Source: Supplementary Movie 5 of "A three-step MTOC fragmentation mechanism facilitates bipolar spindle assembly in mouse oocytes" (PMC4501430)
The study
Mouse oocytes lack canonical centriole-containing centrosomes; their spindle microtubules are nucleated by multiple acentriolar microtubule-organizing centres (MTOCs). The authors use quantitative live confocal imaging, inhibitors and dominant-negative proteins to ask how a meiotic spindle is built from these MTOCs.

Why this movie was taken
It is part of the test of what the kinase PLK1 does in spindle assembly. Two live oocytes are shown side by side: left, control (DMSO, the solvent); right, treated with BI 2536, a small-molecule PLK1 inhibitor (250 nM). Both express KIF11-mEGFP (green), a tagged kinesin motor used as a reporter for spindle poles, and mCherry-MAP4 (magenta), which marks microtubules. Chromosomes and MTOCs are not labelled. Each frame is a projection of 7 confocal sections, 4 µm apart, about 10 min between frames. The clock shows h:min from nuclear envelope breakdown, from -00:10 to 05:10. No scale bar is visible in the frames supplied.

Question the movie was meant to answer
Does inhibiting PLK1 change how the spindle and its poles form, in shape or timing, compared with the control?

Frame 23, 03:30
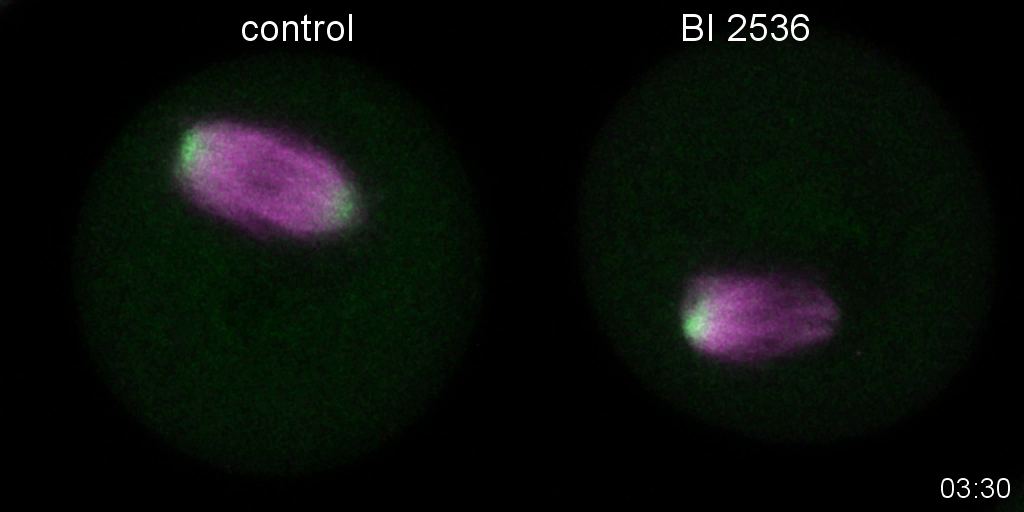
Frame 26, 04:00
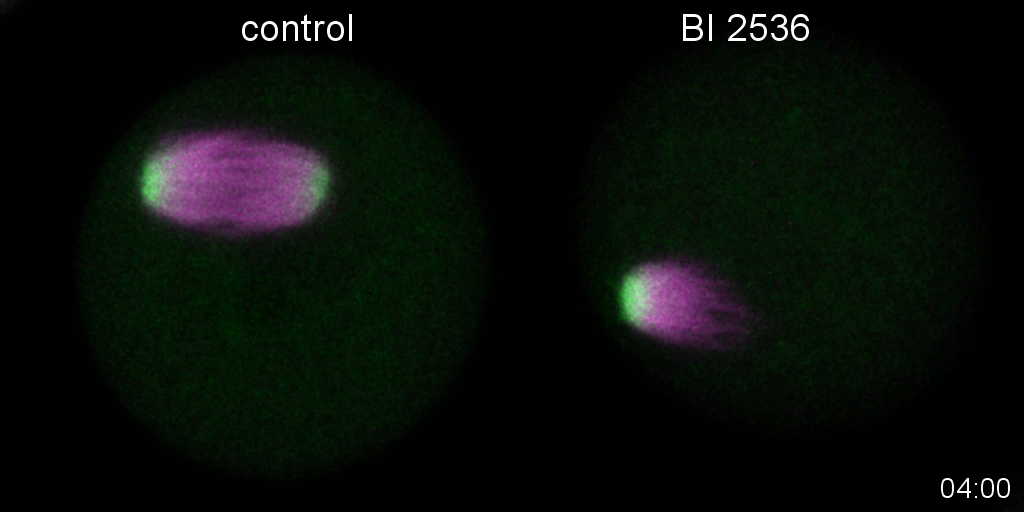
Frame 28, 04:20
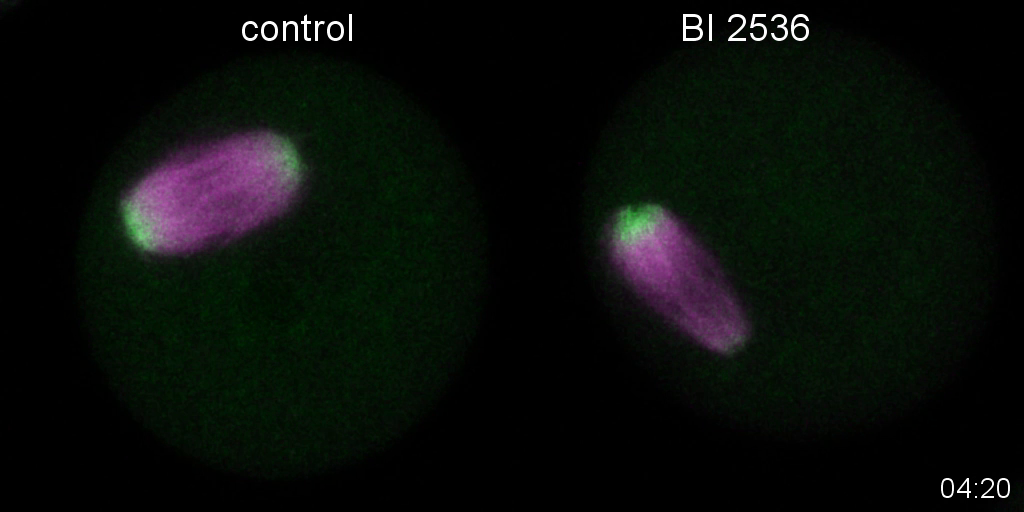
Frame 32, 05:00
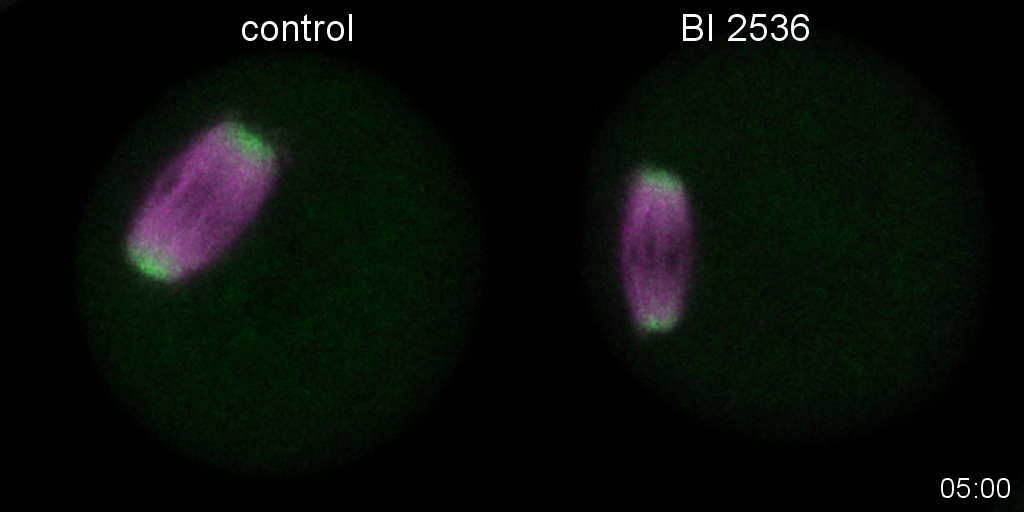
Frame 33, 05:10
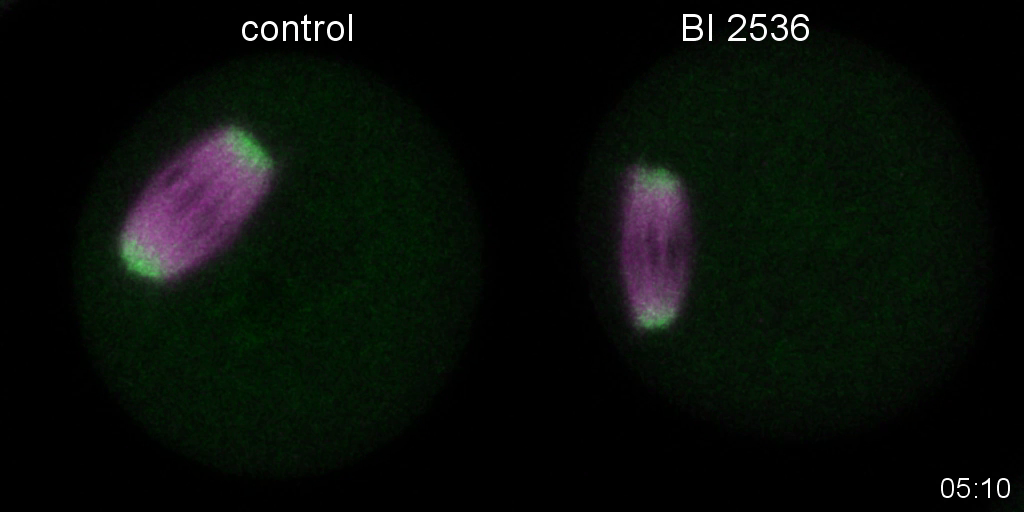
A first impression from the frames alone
The original KIF11 cap dims as the new pole brightens. Seen in frames: from 04:20 to 05:10 the broad bright cap shrinks and dims while the weak end brightens until the two are nearly equal, and the taper becomes a nearly symmetric barrel. Inference: the poles may share a limited, exchangeable KIF11 pool, or material may move along antiparallel microtubules, so a monopolar state could correct itself to symmetry. Independent recruitment at the new pole would not by itself explain the loss at the old one. The spindle also turns and levels during this time, so depth could exaggerate both changes.

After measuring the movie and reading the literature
Old spindle pole dims while new pole brightens
In one mouse egg treated with a PLK1 blocker (1 of 1 in which this could be measured), a lopsided spindle evened out over 50 minutes: the strong end lost about half its KIF11 motor signal while the weak end roughly doubled, but the movie does not show motor moving from one end to the other.

The decisive tests cannot be run on this movie: 3D stacks, tracking of KIF11 from one pole, and an MTOC label in the same cell. One testable prediction of the shared-pool idea, a constant pole sum, failed. What remains is a measured change in one oocyte.

With PLK1 blocked, this mouse oocyte makes a one-poled array, then a lopsided two-poled spindle, then an even barrel. Between 04:20 and 05:10 the old end's KIF11 signal fell from 253 to 130 units while the new end rose from 65 to 127, and their widths converged. The direction held in nine of nine mask and window settings. Control KIF11 as a whole was level, so bleaching is not the cause.

Depth is the main worry, because seven widely spaced sections are projected while the spindle turns. In frame 26 the stack shifts and the new pole vanishes. The control spindle also shows a smaller raw evening, 0.69 to 0.97 in frames 30-33. But there KIF11/MAP4 rose at both ends. In the inhibited oocyte it fell at the old end (1.00 to 0.77) and rose at the new (0.41 to 0.72), and the new half's KIF11 share rose 0.23 to 0.46 against 0.37 to 0.47 for MAP4. Depth may inflate the effect but is unlikely to create all of it.

The mechanism is weaker. The pole sum fell 19% (6 to 34% by setting), the new end gained only half of what the old end lost, both ends gained together before frame 27, and whole-spindle KIF11/MAP4 dipped to 0.45 before returning to 0.51. The paper's 17-oocyte curve keeps rising. In favour, spindle KIF11 was nearly constant in frames 13-26. Since the old end lost MAP4 too, I favour microtubule remodelling with KIF11 exchanging through the cytoplasm; that is untested.

In one other inhibited oocyte, Movie 6, a single detectable Cep192 focus stayed at one end to 13:30 although the spindle became a barrel. KIF11 is not labelled there, so the exchange repeats in none of the movies where it could be looked for: it is simply untested.

The source paper already reports and times asymmetric spindles becoming symmetric, and its Fig. 5a shows this oocyte at 4:00 and 5:00. In what I read and viewed, it does not plot KIF11 per pole. The nearest other opened paper, on PLK1 inhibition in oocytes, reports delay and poor MTOCs. Verdict: a real detail of a reported transition, n = 1; the shared pool is open.

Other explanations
1. Depth, tilt or projection as main cause, about 20%. For: seven sections 4 um apart; frame 26 shows a pole can leave the stack; the axis swings 48 to 89 degrees in plane and both ends finish equally far from the cell edge (42, 42 px); control raw ends also even out late; total MAP4 falls 20% in the BI oocyte (971 to 774) against 11% in control (1718 to 1522). Against: KIF11/MAP4 moves in opposite directions at the two ends only in the BI oocyte; length and cell radius nearly stable in frames 28-33. Colour-dependent depth loss is not excluded.
2. Limited shared pool or direct pole-to-pole transfer (first reader), about 18%. For: spindle KIF11 stayed 427-474 in frames 13-26 while its distribution changed, as control rose 567 to 889. Against: pole sum falls (-6% to -34%); new end gained 62 against 123 lost; both ends gained before frame 27; cytoplasmic signal did not drop; whole-spindle KIF11/MAP4 dips to 0.45; the paper's 17-oocyte curve of mean KIF11 on microtubules keeps rising to 8 h in BI 2536 (Supp. Fig. 7f).
3. Independent recruitment at the new pole plus separate thinning of the old one, about 10%. For: early new-pole gain, old-pole MAP4 loss. Against: old-end KIF11 falls more than its MAP4 and in step with the rise.
4. Bleaching or display scaling, about 2%: control total is flat and one end rises.

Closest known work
Nearest: PMC4501430 (source; opened). Same oocyte; reports and times asymmetric to symmetric conversion. Left as new: only the per-pole KIF11 measurement, with loss at the old pole beyond MAP4, in 1 oocyte.
PMC4319955 (opened, passages): BI 2536 in mouse oocytes; delayed bipolarisation, smaller spindle, low gamma-tubulin and pericentrin at poles; no KIF11 pole exchange in passages read.
PMC12457643 (opened, passages): Kif11 dosage and MTOC sorting in mouse oocytes; KIF11 by staining, no per-pole time course in passages read.
PMC11252449 (opened, passages): standing half-spindle asymmetry in human mitosis tied to unequal pole proteins; not correction.
PMC5797964 and PMC2592692 (opened; only reference lists matched): nothing usable; the latter cites Uteng 2008 on dynein transport of Eg5 to poles, which was not opened.
PMC7253481 (title/abstract only): Prc1 at kinetochores in oocyte bipolarisation.

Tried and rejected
Bleaching and repeated frames. Frame 26 as true loss of the new pole: rejected as an axial shift. Conserved pole sum: fails raw; dividing whole-spindle KIF11 by MAP4 gives similar end points (0.50, 0.51) but a dip to 0.45 between, so it does not rescue conservation. My first draft called that ratio level and said the control had no matching change; both were too strong and are corrected. Movie 7: MTOC fragments, mostly end-on, no KIF11. Movie 1: control Cep192 gathers at both poles, no KIF11. Movie 6 half-spindle MAP4: too scattered for a time course, and its early frames do not reliably register the monopole. Searches in checks found no per-pole KIF11 evening; mitotic Eg5 turnover papers recalled from memory were not retrieved and are not used.

